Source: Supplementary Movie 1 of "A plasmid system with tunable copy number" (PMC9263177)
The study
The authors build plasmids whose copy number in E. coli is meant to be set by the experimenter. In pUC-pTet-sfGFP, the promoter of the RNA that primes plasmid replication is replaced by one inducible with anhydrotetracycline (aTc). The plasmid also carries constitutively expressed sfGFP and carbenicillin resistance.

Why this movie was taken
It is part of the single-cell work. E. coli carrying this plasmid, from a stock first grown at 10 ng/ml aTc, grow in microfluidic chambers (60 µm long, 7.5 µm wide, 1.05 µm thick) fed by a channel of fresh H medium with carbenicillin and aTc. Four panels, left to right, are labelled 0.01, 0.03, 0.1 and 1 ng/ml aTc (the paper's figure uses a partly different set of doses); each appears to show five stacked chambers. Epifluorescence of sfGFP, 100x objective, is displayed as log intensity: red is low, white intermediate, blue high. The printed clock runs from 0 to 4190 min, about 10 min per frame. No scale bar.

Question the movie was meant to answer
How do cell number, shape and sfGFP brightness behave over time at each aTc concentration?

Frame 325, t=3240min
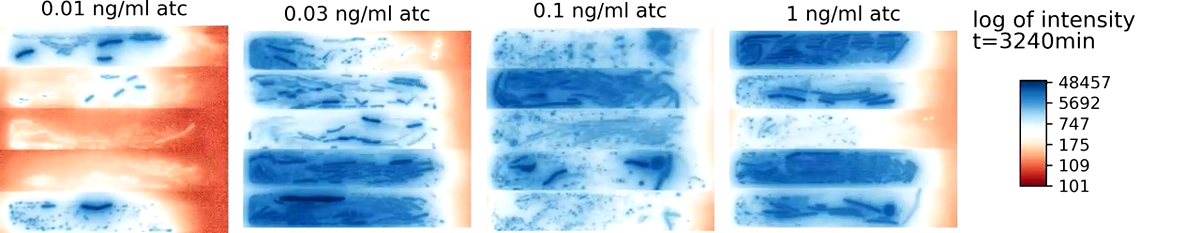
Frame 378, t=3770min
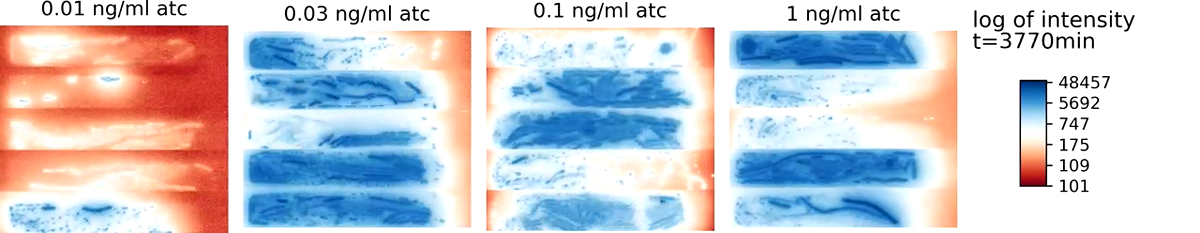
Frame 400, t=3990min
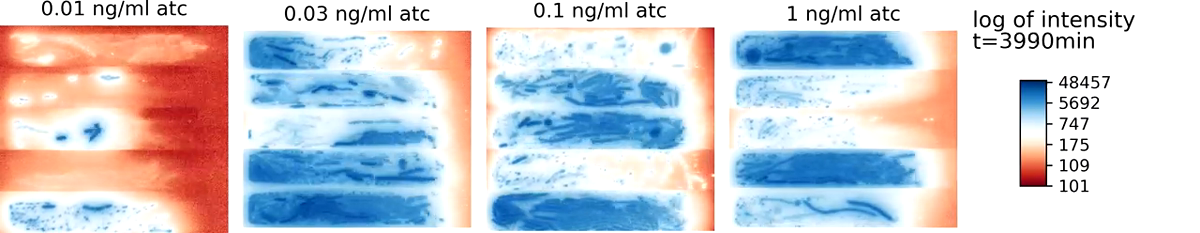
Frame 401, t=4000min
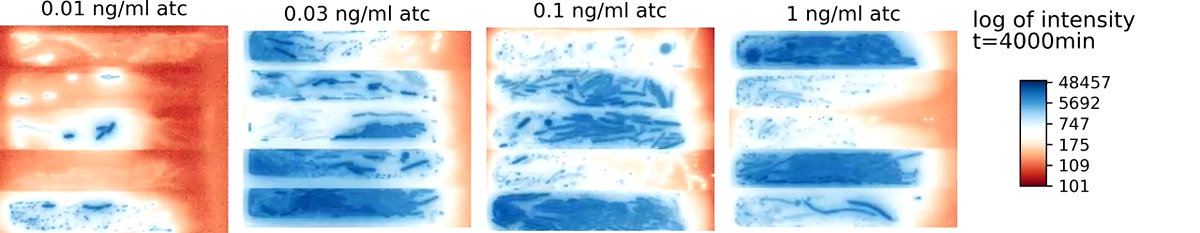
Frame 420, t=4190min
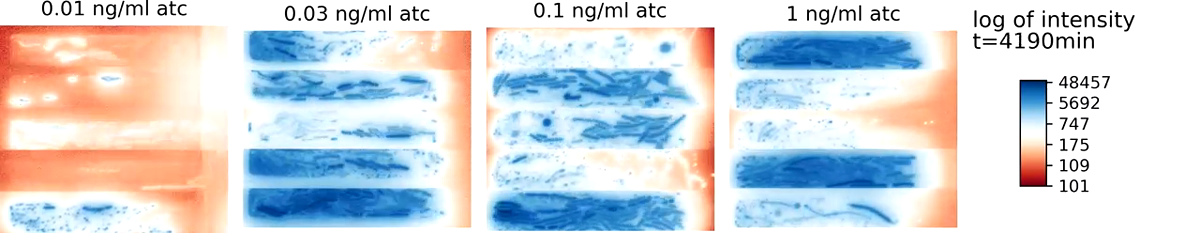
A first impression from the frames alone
Two collapsed chambers are rebuilt in the same order: dim cells first, then a brighter lineage takes over. Seen: after bright filaments and round bodies are lost, the middle chamber fills with a pale sheet, then a bright lineage spreads through it from about frame 343 to 369. The bottom chamber holds mainly specks near frame 325, gains a pale patch near its mouth by 336, fills with pale cells by about 378 and with brighter cells by 396. Inference: low plasmid burden may favour fast refilling, after which carbenicillin selects cells with more plasmid. The mouth-side start in the bottom chamber also allows recolonisation from the channel. The shared order suggests a repeatable succession rather than one lucky mutant.

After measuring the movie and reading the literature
Dim survivors refill two chambers, then turn bright
In two nearly emptied chambers of bacteria, dim cells grew back first and brighter cells then spread from among them, but only five of nine other recoveries checked in the same movie went this way, so the order is frequent and not a rule.

The sequence is real in outline in 2 of 2 focal chambers, but its two halves began differently, it is not a rule, and the proposed selection is not shown. Copy number, genotype and drug dependence cannot be tested from this movie.

In the middle chamber at 0.1 ng/ml, a bright filament and round body dominate until frame 318 and are gone at 319. The pale sheet that seems to appear was already there beneath their glare. At 336-337 a brighter compact object appears on a pale filament at the deep end, and brighter cells spread towards the mouth. After the display settles at about frame 351, log intensity rises from 3.25-3.48 to about 4, reaching the mouth last. By 420 it has fallen again.

The bottom chamber had lost nearly all intact cells. A pale cell at its mouth at 316-321 founds a patch, so reseeding from the channel is likely. A bright cluster at the mouth is later flushed out. The lasting bright population grows from a pale tuft at the patch's deep tip and brightens about 16-fold between 360 and 400, while the mouth patch hardly changes until 388.

I then looked at nine other recoveries. Five go from dim to brighter. Four do not: one refills bright at 1 ng/ml, one stays intermediate, one makes a bright group that is swept out, and one makes a few bright rods without refilling. I also tested whether brightening generally starts at the closed end. It did in only 11 of 22 rises, or 8 of 18 outside the flicker period. I therefore withdraw closed-end takeover as a general mechanism; in the focal chambers it remains a possibility.

The best remaining explanation is variable expression, probably copy number, in surviving or reseeded dim cells. Pale cells grow and are pushed out; none were clearly seen to be killed by drug in favour of bright ones. Apparent growth rates overlap and depend on threshold. Correlated rises in two pairs of 0.01 chambers (r 0.48, 0.41) leave a shared medium change possible there.

The paper describes plasmid loss, overload, activated cells and repopulation, and Fig. S7 plots low, then rising, mean fluorescence at low doses. Figs S1 and S2 add no time course. The nearest other paper, PMC10960800, links copy-number noise to survival of a drug pulse. What is left is a chamber-level sequence in two chambers: a new case of a known kind.

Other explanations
1. Low burden favours fast refilling, then carbenicillin selects plasmid-rich cells (first reader): about 0.2. Selection is plausible, as the paper reports lysis of plasmid-free cells. But pale cells here are pushed out rather than seen to lyse. Apparent area doublings are pale seed 24-59 min, pale deep tuft about 50 min, bright middle patch about 25-87 min for windows from 348 on. They overlap and depend on threshold, so an advantage of either class is neither shown nor excluded. Fig. S2 medians differ little between doses, which gives weak support for a large burden advantage.

2. Bright takeover cells came from the channel: about 0.05. They begin inside both chambers, and the bright mouth cluster in the bottom one was flushed out. The bottom chamber's PALE founder probably did come from the channel (about 0.7).

3. Mutation in origin, tetR or promoter: about 0.1, untested. The fading of the middle chamber by 420 is weak evidence against a stable bright mutant there.

4. Packing, glare or exposure: about 0.07 for the takeover (reference steady after 351, neighbouring regions differ). It does explain the abrupt appearance of the pale sheet at 319.

5. Shared aTc or medium fluctuation: about 0.08. Rises in 0.01 chambers 3 and 4 correlate (r 0.48) and chambers 1 and 2 (r 0.41), which favours it there; the two focal chambers do not (r 0.08), although flicker limits that test.

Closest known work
NEAREST: PMC10960800 (opened at passages). ColE1-like plasmid with bla-TEM-1 and GFP in microfluidic chambers; copy-number noise gives variable GFP, dim cells are less likely to survive ampicillin, bright or filamenting cells survive. Same: copy-number heterogeneity under a beta-lactam. Differs: a lethal pulse, no tunable origin. Left as new: only the within-chamber sequence under constant drug, in which dim cells refill and brighter cells later spread, in 2 focal chambers.

PMC9263177 (source, opened): same system; repopulation, loss, overload, activated cells and the average late rise. Differs: no within-chamber order.

PMC10718426 (opened at passages): model of competition in microchannels; cites that with one closed end all cells descend from the founder at that end. My 11 of 22 count does not show this as a general pattern here.

PMC7935883 and PMC9720003 (title and abstract only): single-cell plasmid counting; theory of plasmid loss versus burden.

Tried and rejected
- Closed-end takeover as a general rule: came out against; deep-first in 11 of 22 rises, 8 of 18 without flicker-period rises. Bulk medians by region cannot separate arrival of cells from brightening, so this is a coarse test.
- Pale sheet as a sudden rebuild in the middle chamber: rejected.
- Bright takeover cells arriving from the channel: rejected as best reading.
- Pale versus bright growth rate: inconclusive; an early bright window (340-352) gave unstable fits, including a negative one.
- Texture velocity: too noisy at the mouth.
- Synchrony: not supported for the focal pair (r 0.08), but r 0.48 and 0.41 in 0.01 pairs.
- Literature searches for closed-end takeover and copy-number feedback gave few relevant hits.
- Not runnable here: copy-number readout, sequencing, no-carbenicillin control, backtracking in raw frames.

